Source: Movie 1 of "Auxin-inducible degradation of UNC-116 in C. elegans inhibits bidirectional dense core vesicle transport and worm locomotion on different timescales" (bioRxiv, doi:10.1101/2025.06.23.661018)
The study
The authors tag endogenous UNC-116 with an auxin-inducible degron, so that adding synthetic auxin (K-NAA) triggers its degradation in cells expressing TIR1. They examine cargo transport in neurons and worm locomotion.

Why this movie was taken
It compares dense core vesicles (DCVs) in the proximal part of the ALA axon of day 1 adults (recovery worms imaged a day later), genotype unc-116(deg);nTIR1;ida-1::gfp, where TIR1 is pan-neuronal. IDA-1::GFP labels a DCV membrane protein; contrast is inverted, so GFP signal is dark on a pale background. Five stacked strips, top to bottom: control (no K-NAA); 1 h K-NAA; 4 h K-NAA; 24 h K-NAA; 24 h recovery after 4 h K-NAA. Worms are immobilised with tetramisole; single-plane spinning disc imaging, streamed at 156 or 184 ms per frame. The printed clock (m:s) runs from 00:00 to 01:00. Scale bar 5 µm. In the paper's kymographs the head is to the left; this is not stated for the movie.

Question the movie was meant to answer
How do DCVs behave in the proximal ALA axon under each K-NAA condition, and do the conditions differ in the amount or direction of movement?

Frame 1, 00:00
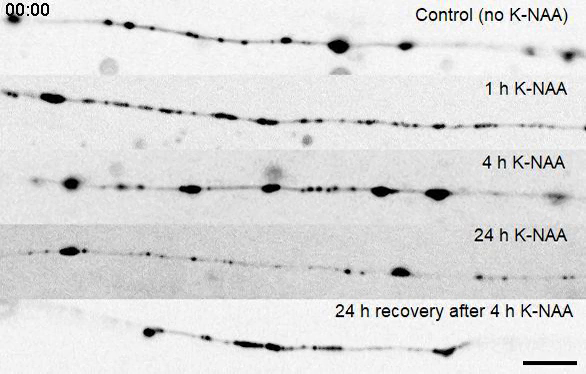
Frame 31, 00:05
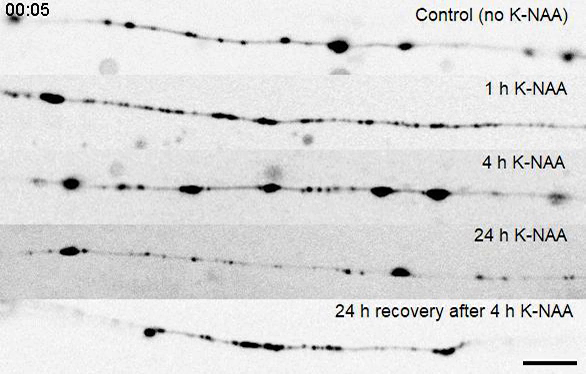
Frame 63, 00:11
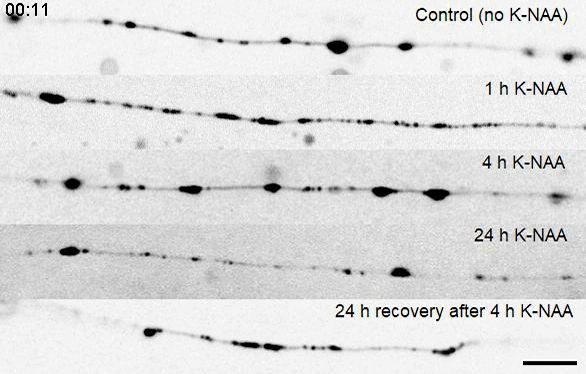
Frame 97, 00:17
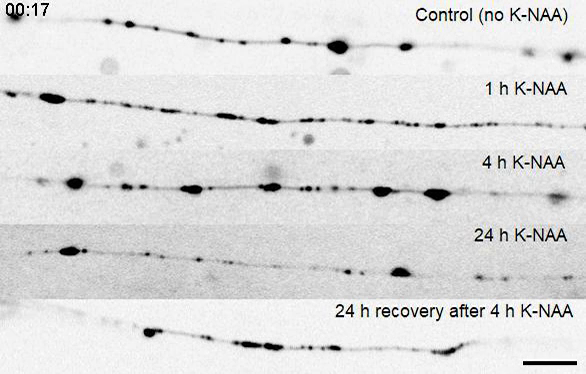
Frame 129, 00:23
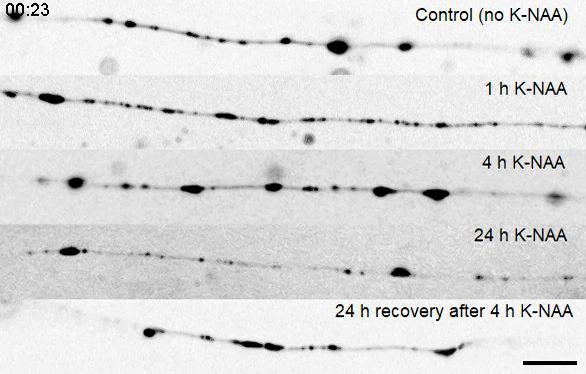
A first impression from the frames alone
Traffic after 24 h recovery is rapid but appears one-way: outward-type runs are back, return runs are not seen. The frame-by-frame notes record about 19 tailward and 0 headward moving segments in recovery, against about 33:18 in the control (tailward assumes head left). Recovery vesicles run at 2 to 2.7 µm/s, so motors and tracks work in one direction. If newly made UNC-116 must first carry dynein outward, return traffic could recover later than outward traffic. Alternatives are dim return vesicles, a short in-focus length, a strip mounted in the opposite orientation, or one unusual axon. The one-way pattern itself does not depend on the orientation assumption, but naming the motor does.

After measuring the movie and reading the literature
Recovery example axon shows only one-way vesicle traffic
In the one recovered axon filmed, all 11 detected fast vesicle runs go the same way, but the authors' counts from 15 recovered worms contain a near-normal share of return runs, so this single, possibly left-right flipped, example does not show that return transport is generally missing after recovery.

First, what cannot be settled: this is one axon for one minute, its orientation is unstated, per-axon counts are unpublished, and neither dynein nor UNC-116 was imaged in it. No other DCV movie exists.

Vesicles carrying neuropeptides move outward on kinesins and back on dynein, and degrading UNC-116 stops most of both. The first reader saw only one direction in the axon filmed 24 h after auxin removal and proposed that returns recover later, because dynein must first be carried out.

Seen: in straightened kymographs, recovery has 11 rightward and 0 leftward runs, against 13:10 in control, 18:11 at 1 h, 9:1 at 4 h and 5:0 at 24 h. It differs from control (P=0.013) but not from the 4 h strip (P=0.48), treating runs as independent. Drift, repeated frames and noise do not explain it. A looser threshold gives 17:3, the three being weak. The detector called fast control returns pasted in 24/24 times at full and 11/24 at half brightness, but a slower one 5/12, and recovery's own runs reversed only 33/60. Bright fast returns are therefore absent; dim, short or slow ones may have been missed.

The general reading fails. In the paper's proximal recovery data, 222 of 528 moving segments are retrograde (15 worms, 29 kymographs), 42% against 44% in control, and its example kymograph contains a return run. The preprint and journal version state recovery in both directions. What stays low is proximal retrograde speed, 1.5 vs 2.1 µm/s, already reported. A lag before 24 h is untested.

Why this axon differs is inference. Zero returns in 10-14 independent runs would be rare (P 0.004-0.0005), but assumed clustering within axons raises it to 0.04-0.12. UNC-116 may still be low in this neuron: whole-worm protein in the uTIR1 strain reached only about 47%, with wide spread, 24 h after a 3 h treatment, and the nTIR1 transgene is extrachromosomal. Or the strip may be flipped: 5/10 of its runs exceed 2.5 µm/s, like control and 1 h leftward runs (9/21) and unlike rightward ones (3/31, P=0.013). Against flipping, 4 h rightward runs are also fast (3/9, P=0.65), and fast outward traffic with little UNC-116 would look the same. The direction label is unsafe.

Nearest work is the journal version, PMC13070256; all that is left is one axon's 11:0 count. It is a real but unrepresentative example. Plotting direction per axon from the existing kymographs, with the strip's orientation, would settle it.

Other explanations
1) Returns recover later than outward runs because dynein must be delivered: about 3% as the general state at 24 h. Against: 222 of 528 moving segments are retrograde. For, weakly: proximal retrograde median speed 1.5 vs 2.1 µm/s in control (P<0.0001), a speed deficit, not absence. An earlier transient lag (<24 h) is untested; dynein was not imaged. 2) Dim, short or slow returns missed: about 15% as main cause; the caller finds only 33/60 reversed copies of this strip's own runs, though that same loss applies to rightward runs and does not by itself bias direction. 3) Short in-focus length: lowers numbers; cannot produce a bias. 4) Drift, repeated frames, noise: excluded. 5) Fast UNC-104-driven outward traffic: compatible with (a); motor identity untested.

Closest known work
Nearest: PMC13070256 (opened), the journal version: same 4 h + 24 h rescue with both directions increased, and 10 h + 24 h rescue with partial recovery in both; microtubule polarity in ALA is assumed. Left as new: only that 1 displayed axon has 11:0 direction. PMC11423817 (opened, but only reference-list passages were returned; abstract): unc-116 mutant impairs both directions; no rescue. PMC4893161 (opened): kinesin-1 carries dynein outward in mammalian axons, the proposed mechanism; no depletion-rescue ordering.

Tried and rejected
Dim leftward tracks sought at several thresholds: none convincing. Drift and frame repeats rejected; noise rejected by frame shuffling. A first, lenient paste test was replaced by the full-caller test (the earlier attempt, a check, printed nothing). Movie strip not obviously matched to Fig. 4A by eye, so the figure cannot fix orientation. Two searches for delayed return recovery found no rescue study separating directions.

